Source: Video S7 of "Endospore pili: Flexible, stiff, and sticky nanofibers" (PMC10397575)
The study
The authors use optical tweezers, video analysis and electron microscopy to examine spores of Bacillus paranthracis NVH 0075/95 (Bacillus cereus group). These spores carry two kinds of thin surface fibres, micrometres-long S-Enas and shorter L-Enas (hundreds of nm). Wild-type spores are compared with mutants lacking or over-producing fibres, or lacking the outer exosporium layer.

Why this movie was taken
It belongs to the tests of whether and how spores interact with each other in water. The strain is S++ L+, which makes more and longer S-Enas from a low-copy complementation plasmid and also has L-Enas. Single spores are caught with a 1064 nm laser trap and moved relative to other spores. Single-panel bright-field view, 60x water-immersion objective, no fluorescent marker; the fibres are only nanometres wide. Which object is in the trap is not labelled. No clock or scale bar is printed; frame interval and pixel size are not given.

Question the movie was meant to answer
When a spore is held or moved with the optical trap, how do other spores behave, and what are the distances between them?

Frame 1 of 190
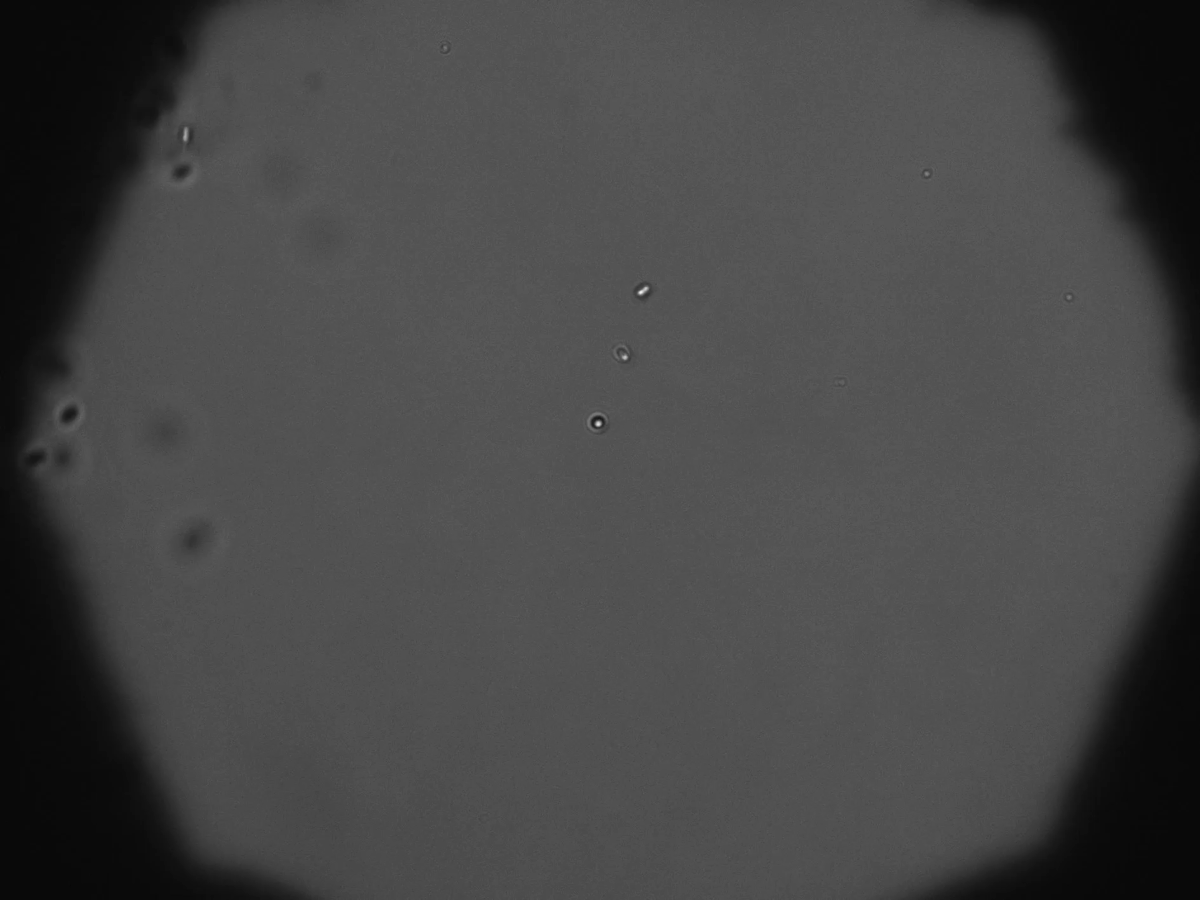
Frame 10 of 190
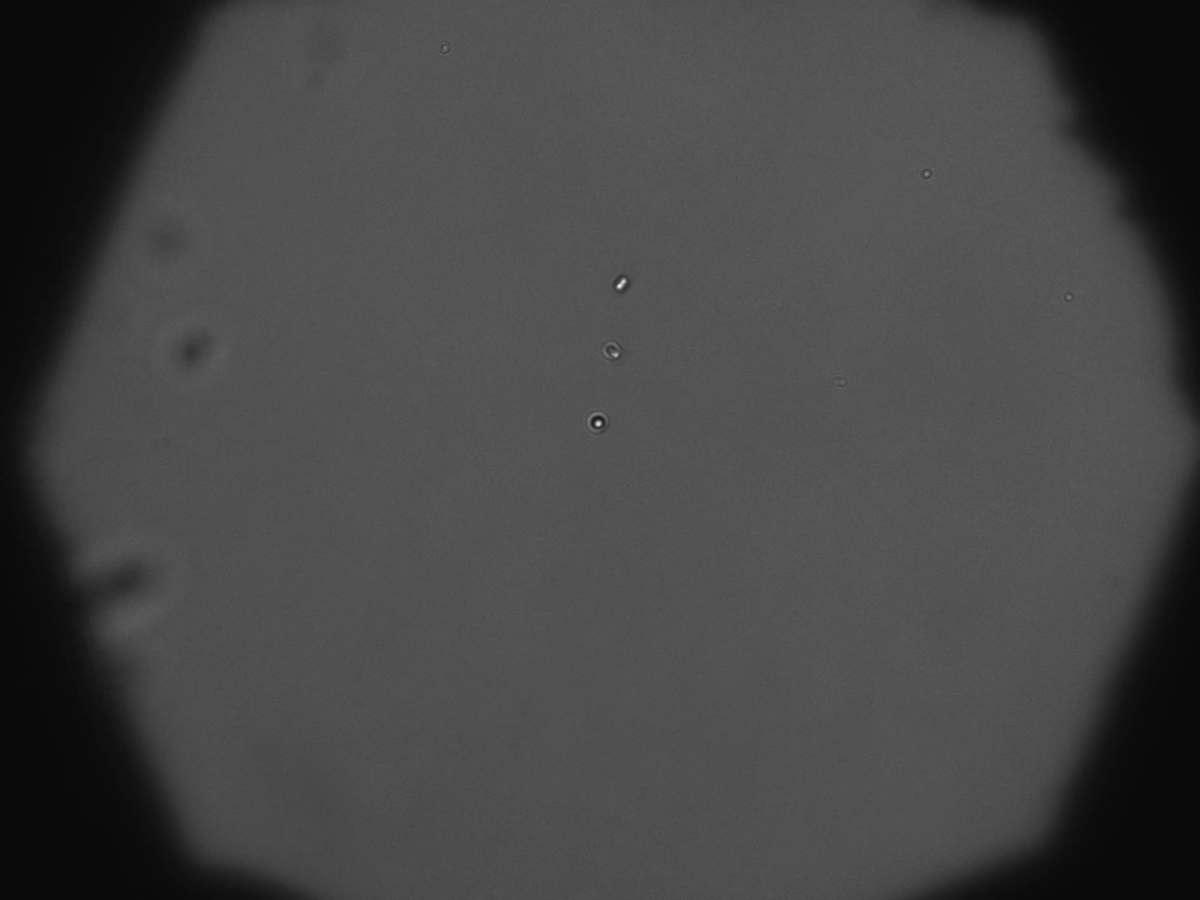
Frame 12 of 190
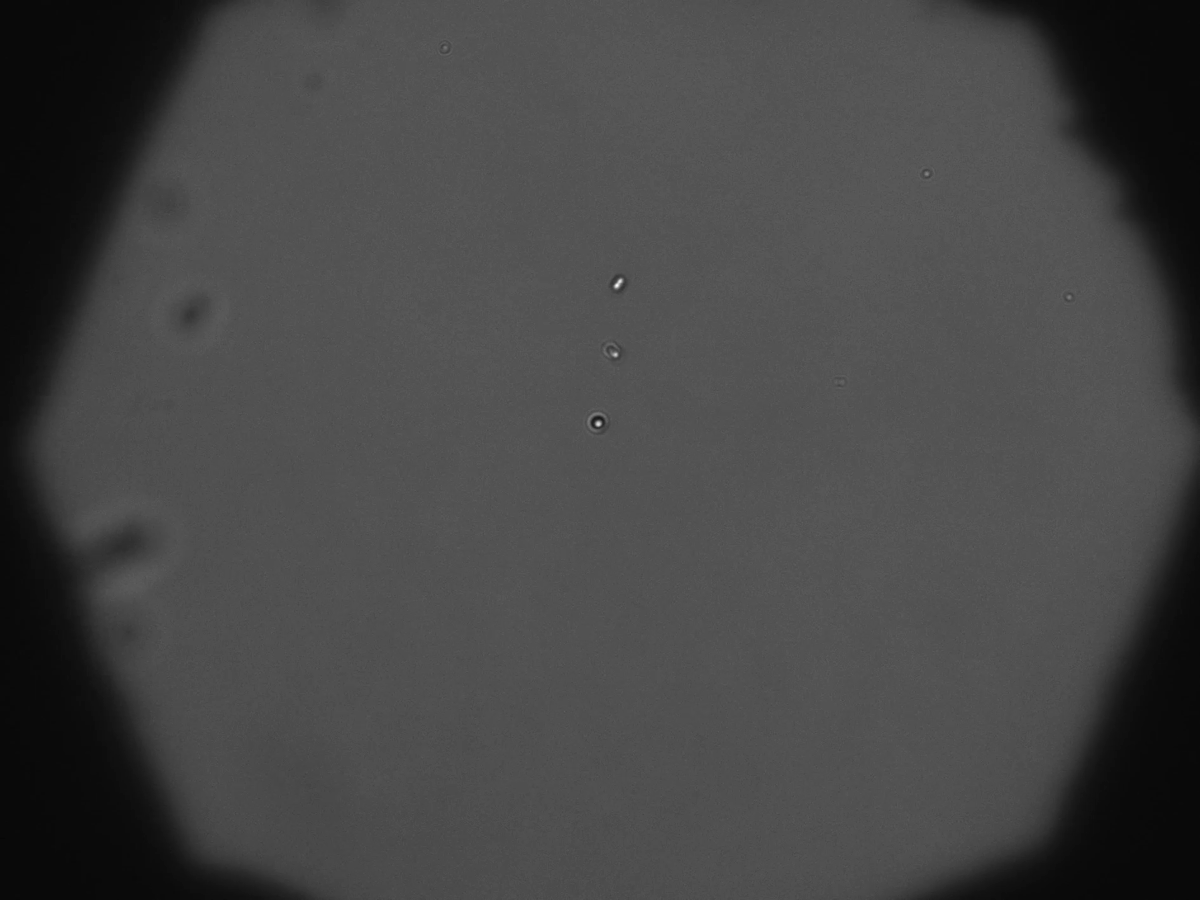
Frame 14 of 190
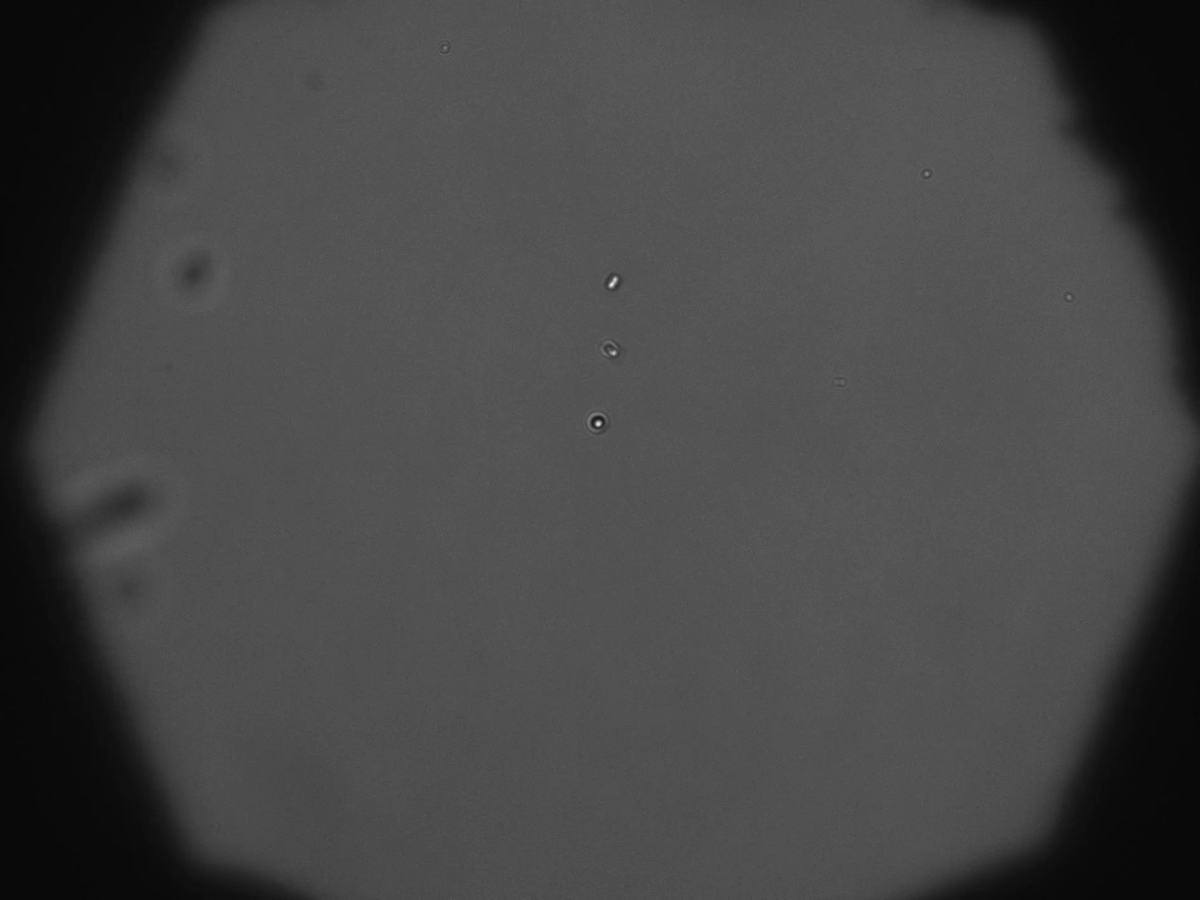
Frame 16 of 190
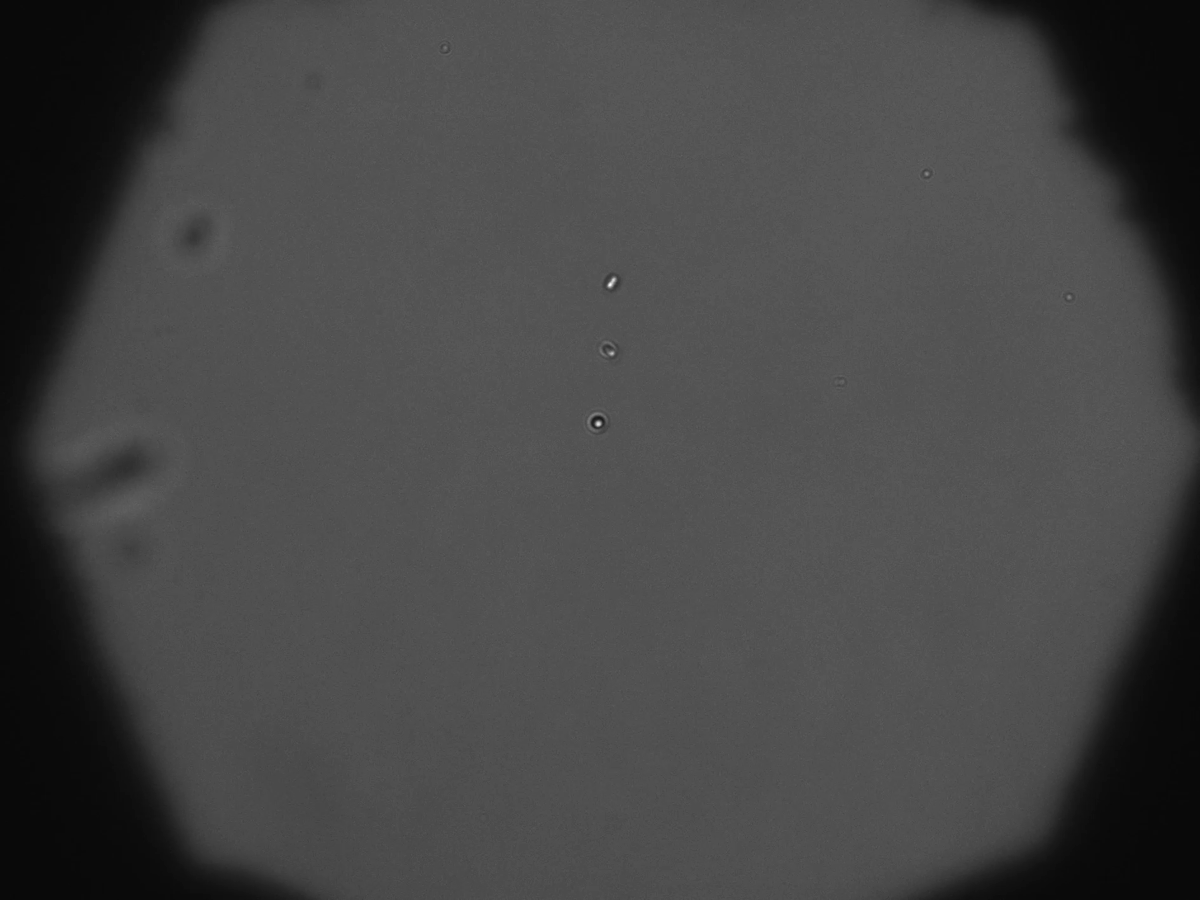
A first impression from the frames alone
The near-equal spacing could reflect a chain of mother cells rather than Ena fibres alone. Seen: three spores lie almost in line at frame 1, with two nearly equal gaps of about four spore lengths that survive flow. The field also holds long bodies, one about as long as the whole row though enlarged by defocus. Established: B. cereus group cells grow in chains and make one spore per cell, so spores released from a chain can start in a row spaced by about one cell length. Inference: remnant wall, septum or other mother-cell envelope could link the spores, alone or with S-Enas. This would explain the regular spacing and why the gaps look long for a single fibre. The notes attribute the links to S-Enas without considering it.

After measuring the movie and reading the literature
Even spore row needs no cell chain
Three spores really do trail in an almost evenly spaced row behind the laser trap, but a leftover chain of mother cells was not tested in this one row, and one similar row assembling in a sister movie plus the authors' electron micrographs favour surface fibres as the link.

The decisive tests for the mother-cell idea (hydrolase, wall stain, electron microscopy of the caught row, separating and remixing) cannot be run on these files. What follows rests on one row in S7, one in S6, and the paper's figures.

The row is real. The lowest spore is trapped, steady to 0.07 px, and two spores trail above it in 190 of 190 frames. Gaps start at 70.2 and 68.4 px and end at 64.5 and 68.0 px; the bend grows from 10° to 20°. At an inferred 0.09-0.097 µm per pixel the gaps are about 6-7 µm, close to the paper's mean for the strain, 7.0 ± 2.5 µm, n = 60.

When background flow stops, around frames 25-36, both projected gaps shrink by 8-13% and later partly recover. This might be tether slack, but the middle spore changes focus then, and tilting by about 30° would shorten the gaps equally. The gaps never collapse. So this measurement does not separate fibre from wall. The bend only shows the row is not one rigid rod.

S6 is more useful. Its trapped spore has no visible partner in sampled frames 1-17. A bright spore arrives from upstream, passes the trap, and ends up held about 75 px downstream, with another about 65 px beyond. This is one event, followed by eye through a focus change. The arriving pair keeps a similar separation throughout, so their own link may be older, and a slack hidden tether remains possible. S6 gaps are near equal too, which does not favour coincidence.

The source paper supplies the rest. Distances rise from 2.9 µm in wild type (n = 17) to 7.0 µm with longer S-Enas, and pearl strings were never observed in S- L+ or exosporium-less spores; I checked that only in a few frames. Fig. 3D spans about 2-15.5 µm and the Fig. 3E row has unequal gaps, about 6.4 and 4.5 µm by eye. In Fig. S6, 2 of 2 S++ micrographs show fibre bundles and no visible wall between spores, though dried and closer together.

Seen: an almost even, bending row. Inferred: its linker. I put S-Ena tethers without a chain origin at about 80%, sisters of one chain linked by S-Enas at 12%, wall remnants at 5%, other threads about 3%. The nearest paper is the source itself, which reports the rows and their fibre explanation; the remaining novelty is an untested alternative that no evidence here favours. Limited searches found no report of it.

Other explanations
(1) Sister spores of one chain, order retained but linked by S-Enas: 12% for this row. For: unseen history; near-equal gaps in 2 of 2 movie rows. Against: broad published gap range; one S6 link appears to form with a passing spore. (2) Mother-cell wall or septum remnants as the link: 5%. For: B. cereus cells chain (established knowledge); rods and ghosts remain in the preparation. Against: spacing depends on strain genotype; fibres but no wall in 2 of 2 S++ micrographs; trailing spores are not aligned with the row; spores were washed three times and gradient-purified. Not tested directly here. (3) Debris, DNA or matrix thread: 3%. Debris is visible in S6; strain dependence argues against. (4) Optical or hydrodynamic co-movement without a tether: <1%; the trailing spores hold position against 20 px/frame flow about 6-13 µm from the trap. 'Gap too long for one fibre' is not a strong objection, since the strain has extra-long S-Enas and two fibres can join; but no S++ fibre lengths are plotted.

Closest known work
Nearest: PMC10397575 (opened, the source): same strain, rows and distances, explained by S-Ena; mother-cell chains not discussed in passages read. What is left as new is only an untested alternative and a small description of gap and bend change with flow in one row. PMC12628813 (opened, passages): cites earlier work that S-ENAs give longer-range and L-ENAs close-range aggregation; no chain origin there. PMC12921279 (opened, passages): B. paranthracis time-lapse, ENA proteins made before mother-cell lysis and spore release, so sisters could link at release (my inference, not stated there). PMC11952670 (opened, passages): F-ENA and loose B. thuringiensis spore clusters without direct body contact; different fibre. PMC8619143 (opened, passages): Ena-bearing spores aggregate more; Ena up to 6 µm in one strain. Environ Microbiol 2024 e16678 was not found and not read.

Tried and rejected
Gap shortening as proof of a flexible link: withdrawn, because the middle spore changes focus at the same time and tilt could give the same drop. A faint wall or sheath by averaging 140 aligned frames: none, sensitivity unknown. Two flow scripts failed; redone by FFT. The defocused long bodies as a ruler: rejected, blur enlarges them and single cells cannot be told from chains. The automated S6 gap list has stray detections, a merged trap position (frame 141) and a displaced middle detection (frame 125); only consistent frames are quoted. Searches for spores held in chains after mother-cell lysis gave no match. My earlier wording that all three of the reader's refutation conditions were met was too strong and is removed.

